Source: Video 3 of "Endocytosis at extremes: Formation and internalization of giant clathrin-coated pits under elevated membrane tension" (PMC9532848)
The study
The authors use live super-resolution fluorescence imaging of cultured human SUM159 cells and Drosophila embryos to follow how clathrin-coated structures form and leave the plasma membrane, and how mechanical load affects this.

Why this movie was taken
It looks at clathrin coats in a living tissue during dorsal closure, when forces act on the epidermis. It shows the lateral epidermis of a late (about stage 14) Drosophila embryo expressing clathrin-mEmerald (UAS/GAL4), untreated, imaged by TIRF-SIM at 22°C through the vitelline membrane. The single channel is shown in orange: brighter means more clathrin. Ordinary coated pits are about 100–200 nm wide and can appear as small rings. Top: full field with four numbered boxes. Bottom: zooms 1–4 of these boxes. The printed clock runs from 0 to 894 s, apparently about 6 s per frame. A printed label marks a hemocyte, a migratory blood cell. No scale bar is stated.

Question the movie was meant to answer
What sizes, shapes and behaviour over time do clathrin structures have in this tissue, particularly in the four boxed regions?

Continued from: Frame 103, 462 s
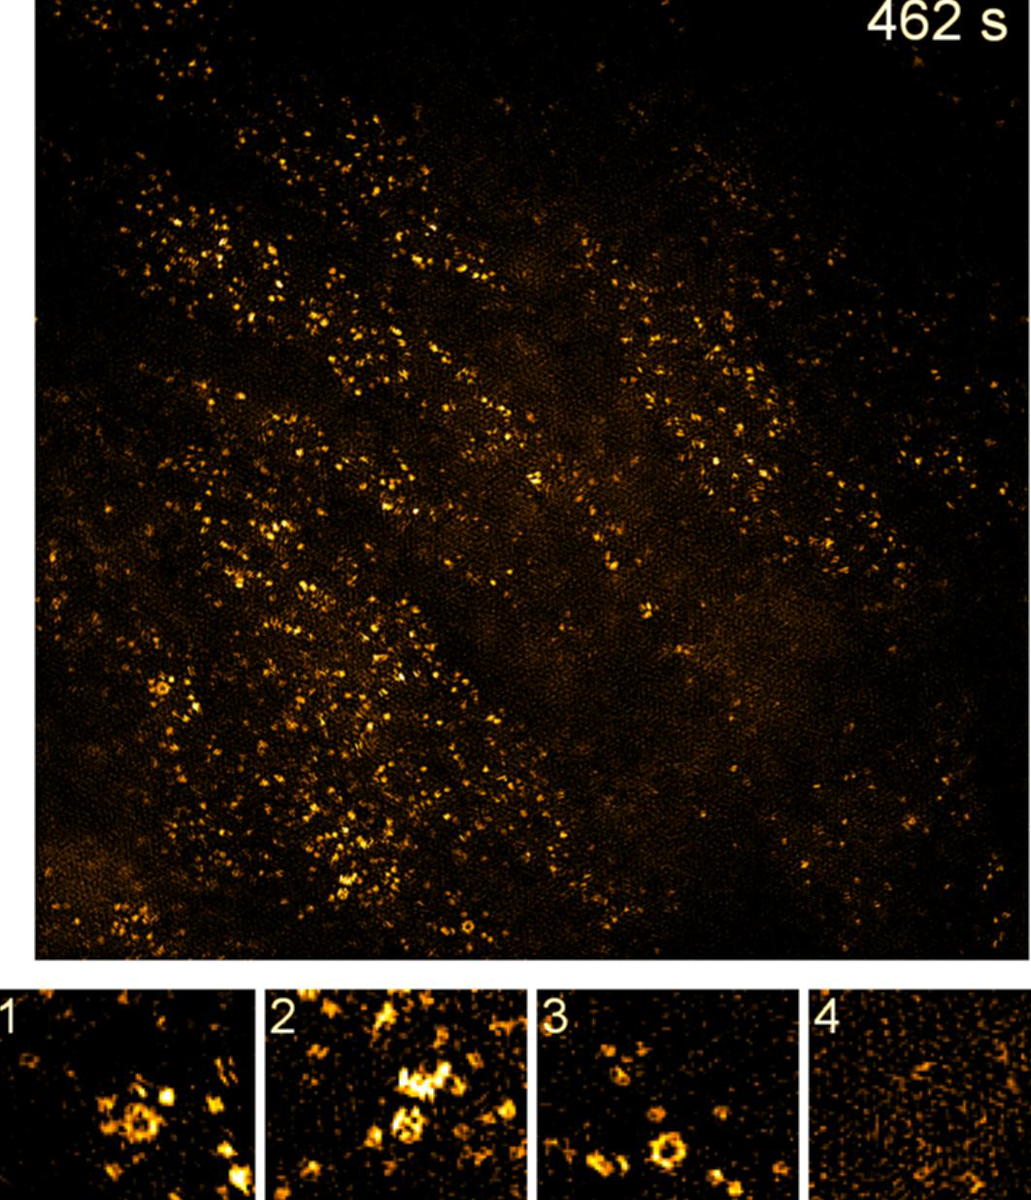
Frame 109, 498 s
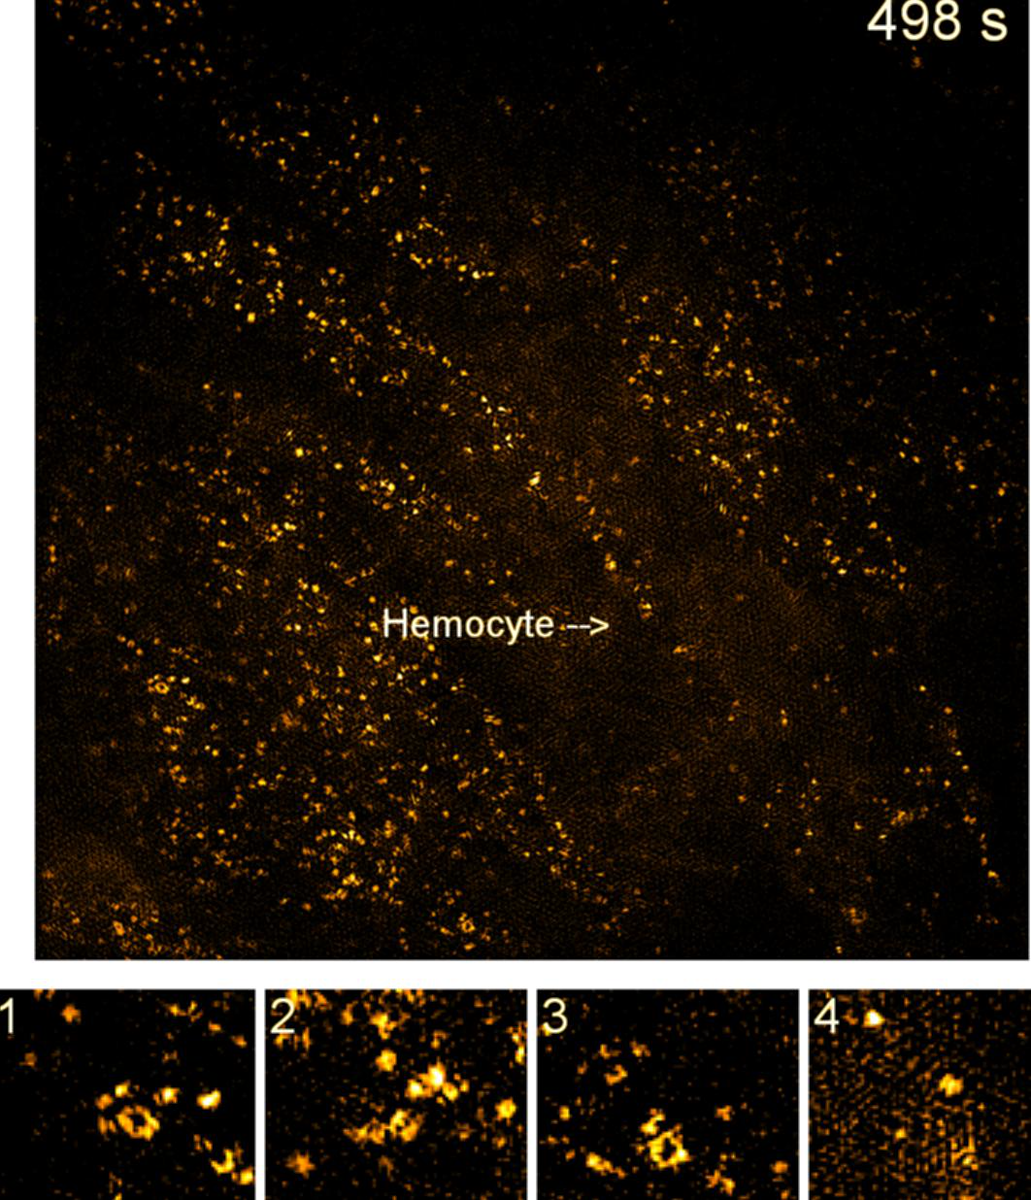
A hemocyte, now labelled, is spreading as a thin sheet across the part of the field that includes region 4. Its clathrin-mEmerald forms a faint diffuse sheet with a rounded border by 498 s, dotted with small mobile coats or vesicles. Hemocytes usually patrol beneath the epidermis, for example between it and the ventral nerve cord (PMC2830251), but the movie's legend places this one between the epidermis and the vitelline membrane, on the side facing the objective. That fits a TIRF view of its sharp spots while the epidermal coats it covers go out of focus. The bright spots in region 4 at 486–498 s are therefore most simply the hemocyte's own clathrin, not recovered epidermal pits. Much of the older central haze was present from the start and hardly changed, so that part is not explained by this cell's arrival.

The rings in regions 1 and 3 remain past eight minutes; region 1's looks flattened at 498 s. A small coat beside region 3's ring brightens and touches it at 498 s, a flicker at a site already occupied. Region 2 loses its clear ring again, but striping around 486 s points to tissue motion during SIM acquisition, so this is not evidence of disassembly.

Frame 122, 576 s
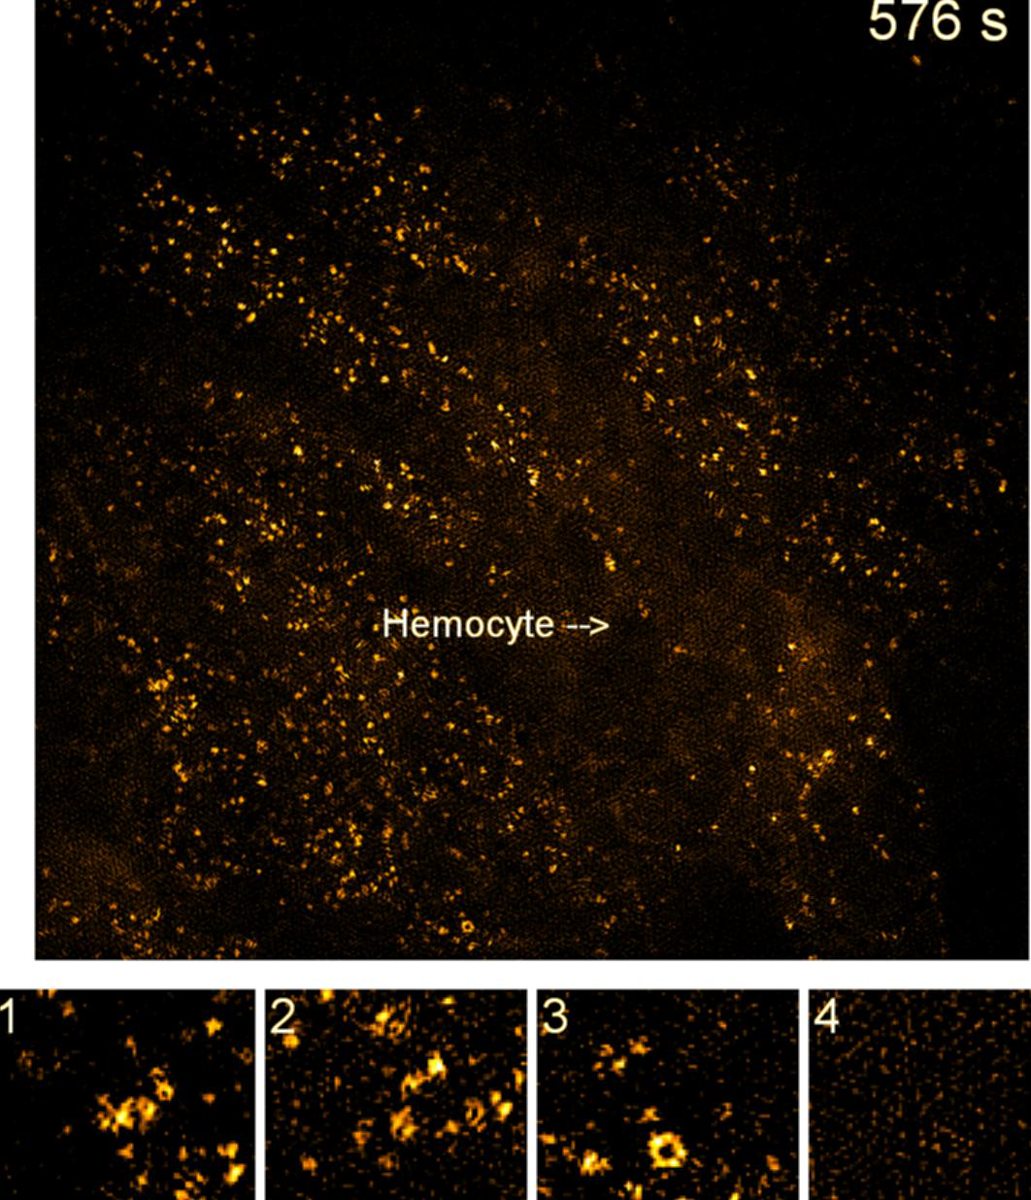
The hemocyte is gathering itself in as it crawls over the outer face of the epidermis. Its diffuse clathrin-mEmerald, thinly spread before, concentrates from about 552 s into a denser patch by 576 s, where bright spots also converge. The sharp border that sweeps inward across region 4 over the same period is the hemocyte's own edge, lined with its mobile spots, because the stationary epidermal coats in the other regions do not move with it. As that edge passes, at about 540–570 s, the spots in region 4 leave with the background glow. The uncovered patch is dark, so the epidermis there has not come back into the evanescent field, and whether its large coat still exists cannot be seen.

Region 3's ring is still open and round past nine and a half minutes. The small coat beside it brightens again at 564 s and dims without leaving its site, so it is not a single short-lived pit. Region 1's ring stays closed in most frames until about 564 s, then its rim breaks into lumps; it has recovered from uneven phases before, so this is not yet disassembly. Region 2's assembly remains at its site, with an irregular outline.

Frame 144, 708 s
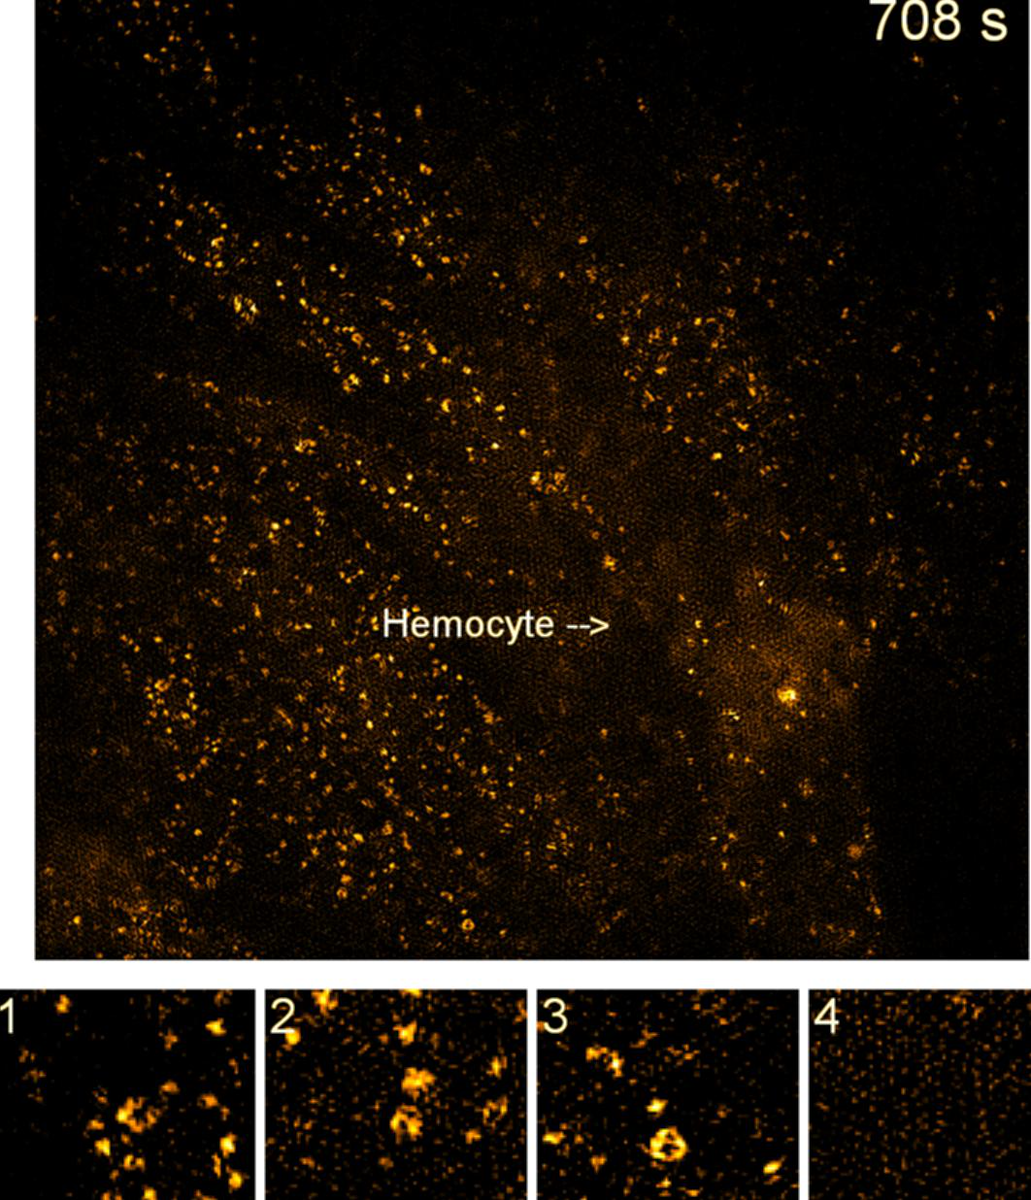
The hemocyte is becoming compact and is now moving actively: by 708 s its diffuse mEmerald glow forms a dense patch around one very bright body, where a looser cluster of spots lay at 576 s. That cluster stays in place at about 606–642 s and weakens, then brightens into a tighter body that advances from about 660 s, roughly 2 µm by 708 s if ordinary coats are as wide as in a companion movie with a scale bar. The epidermal coats in regions 1–3 shift far less than one coat width, so tissue drift does not carry it. The sharp border beside the patch is the hemocyte's own edge, retreating as the cell narrows. A Golgi-endosome cluster would fit the bright body, since clathrin also works on those membranes, but clathrin alone does not identify it.

Region 3's ring has now lasted nearly 12 minutes at almost the same width, though some signal crosses its centre at 708 s. Region 1 remains a broken, curved assembly, briefly ring-like at about 618 s. Region 2's coat persists as a more filled lump; the second lump beside it is the neighbouring assembly seen from the start. Region 4 stays dark after the hemocyte's edge has left, so its epidermis is still out of focus and its coat's fate is hidden.

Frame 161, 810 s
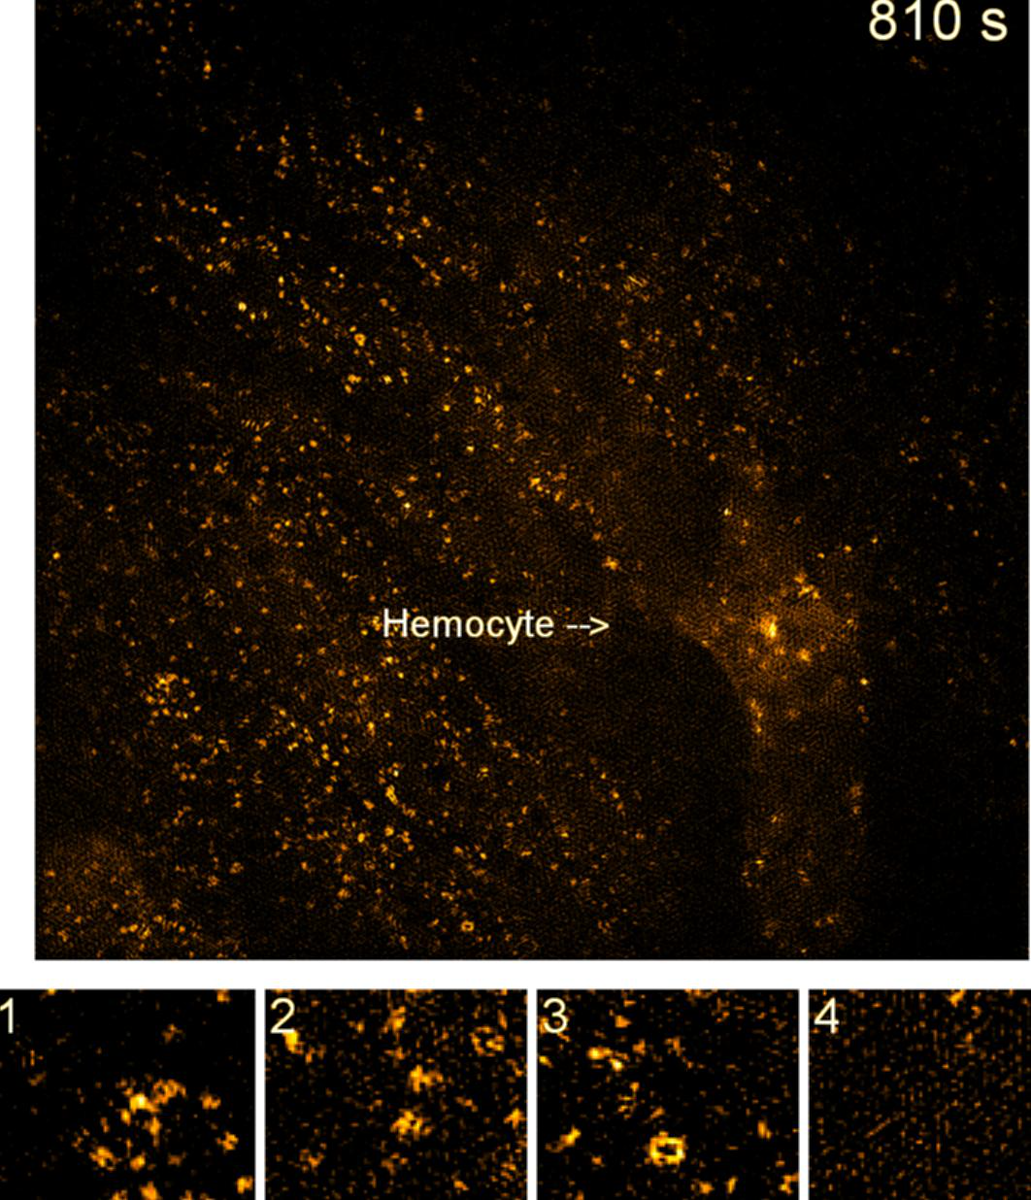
The hemocyte is crawling forward and reshaping itself. Its bright clathrin-mEmerald body advances steadily from 708 to 810 s, about 2 µm at a little over 1 µm per minute by the same estimate, together with the surrounding glow, while the epidermal coats stay in place. This is slower than the 2.8 µm per minute average reported for stage 15 hemocytes (PMC5695906), in a cell squeezed between epidermis and vitelline membrane. From about 744 s a narrow process points ahead of the body, and a long band trails behind it. By 810 s a smooth, concave edge outlines the body on one side. A cell pulling its body forward behind a leading process would look like this, probably driven by actomyosin, although local loss of contact with the evanescent field could also sharpen that edge. The body moves with the cell, which favours an internal Golgi-endosome cluster over pits in the epidermis.

Region 3's ring, still open at 13.5 minutes, remains the strongest example of a persistent large coat. Region 1 briefly closes into a curved, ring-like cluster at about 726–762 s, then loosens into lumps. Region 2's coat and its neighbour are dimmer but hold their sites, and region 4 shows no recovery of its coat.

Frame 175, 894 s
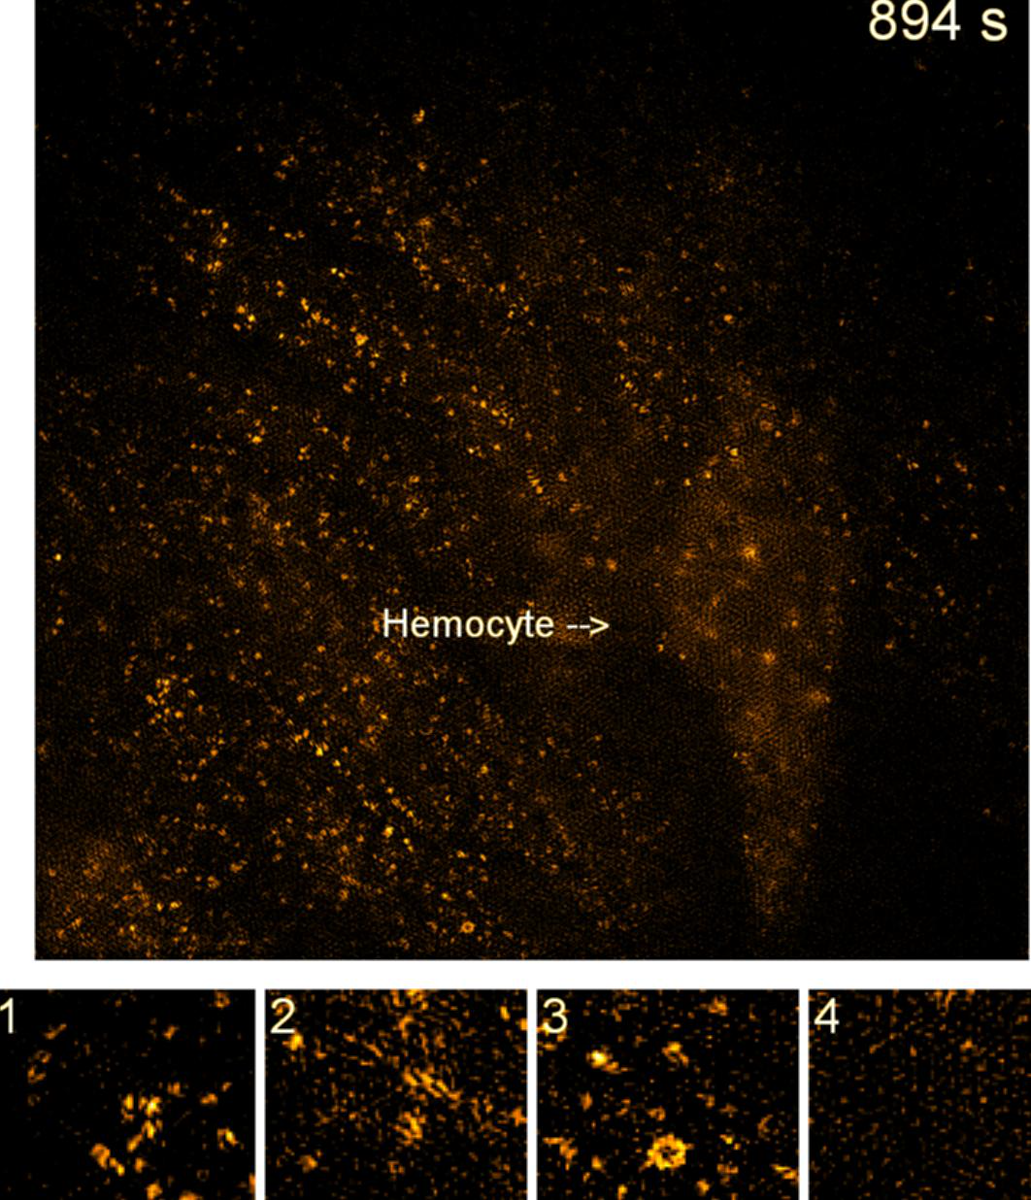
The hemocyte is migrating, and its rear is now being drawn in behind it. The bright clathrin-mEmerald body advances farther in the same direction, at roughly 2 µm per minute between 810 and 876 s by the earlier size estimate, while the ring in region 3 stays put. The long band behind it narrows to a taper whose tip, beyond the field at 810 s, lies just inside by 894 s. Actomyosin contraction at the rear, with loss of adhesion, probably drives this, though the tail could partly be lifting out of the evanescent field. The bright body dims late, so its clathrin-rich membranes may be dispersing or moving deeper. Epidermal coats beside region 4 have partly brightened again since the cell moved off, as expected if it had pressed that tissue out of focus, but region 4 itself remains dark.

Region 3's ring persists to the end, almost 15 minutes, with an open centre and a beaded rim at 894 s. Its true lifetime is therefore longer still, as expected of a stalled coat, although neither membrane tension nor cargo uptake was measured. Region 1 ends as separate lumps, so it may be a cluster of pits or a fragmenting coat. Region 2's coat is still at its site in the last half minute, dim and without a clear centre, although striping hides it in the final frame.

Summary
Epidermal cells internalise membrane and receptors by assembling clathrin on the plasma membrane, bending it into pits that dynamin releases before the coat is shed. Through the movie, small coats appear and fade while a few wider assemblies outlast them. Region 3's dim assembly resolves as a ring by 18 s, strengthens by 198 s and keeps its width and open centre to 894 s. Region 1's ring is closed in most frames until about 564 s, then breaks into lumps, with brief ring-like phases (about 618 and 726–762 s). Region 2's assembly shows a ring intermittently, fills in late and is still at its site at 888 s. Region 4's coat dims from about 240 s and is gone by 288 s, as coats in the adjoining epidermis dim with it and a hemocyte's mobile clathrin spots arrive. The movie's legend places this hemocyte between the epidermis and the vitelline membrane and says that region 4's coat goes out of focus because of it. The hemocyte spreads over region 4, withdraws its edge from there at about 540–570 s, condenses around a bright clathrin body, and crawls away with a tapering rear by 894 s.

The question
The movie answers largely. Most clathrin structures are small, changing spots, but all four regions hold wider, ring-like coats. The rings in regions 1 and 3 are about 2.8 times as wide as ordinary spots at half brightness, and those in regions 2 and 4 about 2.4–2.5 times. If ordinary spots are as wide here as in a companion movie with a scale bar (0.12–0.14 µm), these coats are roughly 0.3–0.4 µm across. They persist for at least nine minutes as a ring (region 1) and about fifteen (regions 2 and 3), against about one minute for ordinary pits and 4–5 minutes for flat plaques in cultured cells (PMC2731173). All four are present at or near the first frame, so lifetimes are minimum values; region 4's four minutes measure only how long it stayed in focus. No internalisation of a large coat is shown. Stalled or slowly maturing coats fit best, but pit clusters or endosomes remain possible. Tension and cargo uptake were not measured.

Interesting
First, region 3's rim changes brightness while its width stays almost constant. This could mean that clathrin exchanges within a size-limited coat. I am confident of the constant width but not of exchange; photobleaching the ring while imaging AP2 and cargo would test it, and a surface-only dye would exclude an endosome.

Second, large coats in one tissue have different fates: region 3 persists whole while region 1 breaks into lumps. A companion movie of the same tissue shows rings breaking into fragments, which makes splitting of one coat more likely here than a chance cluster of pits. Local tension or curvature might decide which coats split; confidence is low. Laser ablation of nearby junctions, with cell outlines and dynamin labelled, would test it.

Third, a blood cell crawling over the outer face of the epidermis can make endocytic structures seem to vanish. Its spots are told apart by their motion: about a tenth are at the same site after 24 s, against more than half of epidermal coats. Coats beside region 4 partly brighten again once it moves off, which supports displacement of the tissue. The bright body that travels with the cell may be a Golgi-endosome cluster; I am confident that it moves but not of its identity, which Golgi and endosome markers in three-dimensional imaging would settle.

